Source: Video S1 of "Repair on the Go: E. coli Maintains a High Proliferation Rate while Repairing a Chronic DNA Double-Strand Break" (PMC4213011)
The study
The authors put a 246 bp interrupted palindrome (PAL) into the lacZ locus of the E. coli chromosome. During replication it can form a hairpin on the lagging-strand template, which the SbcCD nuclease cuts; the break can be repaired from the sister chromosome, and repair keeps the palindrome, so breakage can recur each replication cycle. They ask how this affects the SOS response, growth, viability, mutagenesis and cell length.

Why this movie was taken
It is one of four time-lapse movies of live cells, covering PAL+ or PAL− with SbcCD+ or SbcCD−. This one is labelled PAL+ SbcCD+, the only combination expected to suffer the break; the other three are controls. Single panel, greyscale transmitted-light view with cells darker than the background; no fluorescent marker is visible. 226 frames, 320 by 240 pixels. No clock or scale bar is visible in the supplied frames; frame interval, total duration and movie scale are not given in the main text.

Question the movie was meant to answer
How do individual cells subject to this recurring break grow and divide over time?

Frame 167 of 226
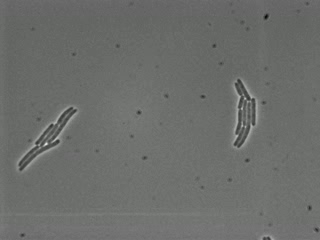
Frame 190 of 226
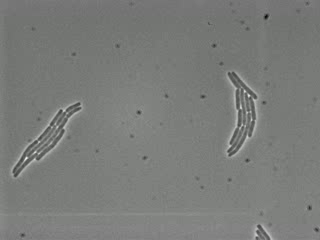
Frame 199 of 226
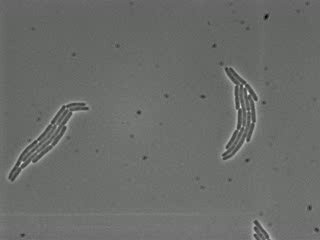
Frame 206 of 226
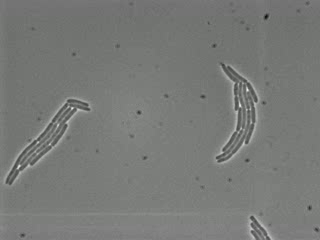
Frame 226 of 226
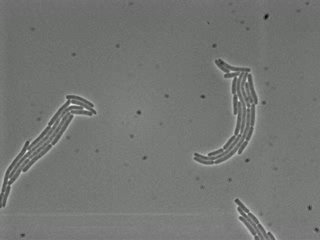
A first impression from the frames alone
One long cell divides off-centre twice, once toward each end, and leaves a long undivided middle piece. Seen: this cell first splits well above its middle by about frame 190, leaving a lower part more than twice as long as the upper. That lower part then pinches near its outer end (notch by about 206, gap by about 213), leaving an inner piece more than three times as long as the outer daughter. The inner piece keeps its length and shows no clear cleft at the end. Established: nucleoid occlusion and Min position FtsZ, and long E. coli cells can divide away from midcell. Inference: successive end divisions around one retained middle are what one unresolved, repair-tethered nucleoid would give, because only DNA-free or fully segregated ends could close. Normal use of quarter positions in an elongated cell fits too, and a founder of the unbroken PAL− SbcCD+ control also divided late and off-centre.

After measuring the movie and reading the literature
Long bacterium sheds one cell from each end
In one overlong E. coli cell of the break-suffering strain, a cell was pinched off first at one end and then at the other, each about a quarter of the way along, leaving a long middle piece that kept growing; overlong E. coli are already known to divide this way, and the movie cannot say whether DNA breaks caused it.

The tests that would decide the mechanism could not be run: nothing labels DNA, FtsZ or membrane, and an automatic count of division positions failed. What follows rests on one cell, in one of two microcolonies of one of four movies.

That cell does release a daughter from each end in succession. It grew from 46 px at frame 167 to 66 px at frame 190. A notch at 186 became a gap by 190, 16 px from the upper end, or 0.24 of the length. The remaining 50 px part grew to 68 px and pinched at 206-209, again 16 px from its free end, or 0.23; the gap was clear by 215. The middle was then 52 px, 3.3 times the outer daughter. Both gaps persist and have bright flanking notches.

Two results go against the first reader. The middle does not keep its length: it reached 71.5 px by 226, doubling in about 37 frames against 40-45 for its lineage. And although no clear cleft is seen inside it, one axial peak beside a neighbour's pole is about as prominent as a true gap, without the flank notches. Only about half a doubling was filmed after the second cut, so 'not visibly divided yet' is supported and 'retained' is not.

The simplest reading is an elongated cell using regularly spaced division sites, end sites first. Recovering uropathogenic E. coli filaments do this, with rings near 1/4, 1/2 and 3/4, and drug-treated filaments bud at their tips. That the same rule placed these two cuts is inference. A repair-tethered middle is not excluded. The follow-up on this palindrome reports delayed nucleoid separation and cytokinesis, which favours it, but lacZ loci well separated from each other and from the division plane, which does not.

The controls do not settle it. The two-ended sequence was seen in none of three by eye, but none supplied a traced cell as long. Of two long divisions traced in the PAL- SbcCD+ control, one was off-centre (0.39) and one near the middle (0.52). Off-centre division therefore does not require the break; serial two-ended division without it remains untested here.

The source paper reports elongation and cites the movies for filamentation, without division positions in the parts read or in Figs 2, 3 and 6; File S1 was unavailable. I score this a single new example of a known division pattern.

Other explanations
1) A repair-tethered nucleoid holds the middle; only the ends can close. About 10%. For: DSBR cells show delayed completion of cytokinesis and unsegregated DNA at the division plane (PMC6959608); the two-ended pattern was seen only in the break strain. Against: the same study finds lacZ loci well separated from each other and from the division plane; an ordinary middle predicts the same movie; observation after the second cut is too short. That study's nucleoid analysis covers cells with one or two nucleoids, so it does not rule a tether out in longer cells.
2) The middle already holds an unresolved septum. About 8%. For: the axial peak near (238,146), prominence 17-22. Against: no paired flank notch.
3) Tracking or halo error for the two gaps. About 2%. Against: both persist with bright flanks.
4) Pad, crowding or bending effects on division position. Not separable here and compatible with the leading reading; the control founder divided at 0.39.

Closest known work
Nearest: PMC9233674 (opened): UTI89 filaments recovering on agarose pads pinch off rods near one end and then near both ends. Same pattern; cause and filament length differ.
PMC9839882 (opened): E. coli filaments under sub-inhibitory ciprofloxacin or cephalexin repeatedly bud short cells at their tips; drug stress rather than one site-specific break.
PMC6959608 (opened): same palindrome system; delayed completion of cytokinesis and nucleoid separation; no serial end division in the passages read.
PMC5061873 (opened): FtsZ-deprived filaments keep potential septation sites and reuse them.
PMC4213011: source.
Left as new: only one example of two successive quarter-position divisions in a PAL+ SbcCD+ cell.

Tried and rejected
Paths with few waypoints escaped into a neighbour at 202, 215 and 220; redone with more waypoints and transverse snapping.
An internal peak at (238-239,146-148) was partly centreline error; after snapping it fell below zero but kept prominence 17-22, so it is kept as evidence against a cleft-free middle.
Automatic segmentation for a movie-wide census merged or broke cells.
The neighbouring long cell on the inner side of the bend (40-54 px, frames 212-226) gave only weak internal peaks, not a repeat.
Closer sheets of the left colony, the upper right colony and the PAL- SbcCD+ lower colony yielded no second case I could trace with confidence.
Moment-based lengths of the control founder (58 px at frame 74) exceed its traced length (47 px at 75); the traced value is used.

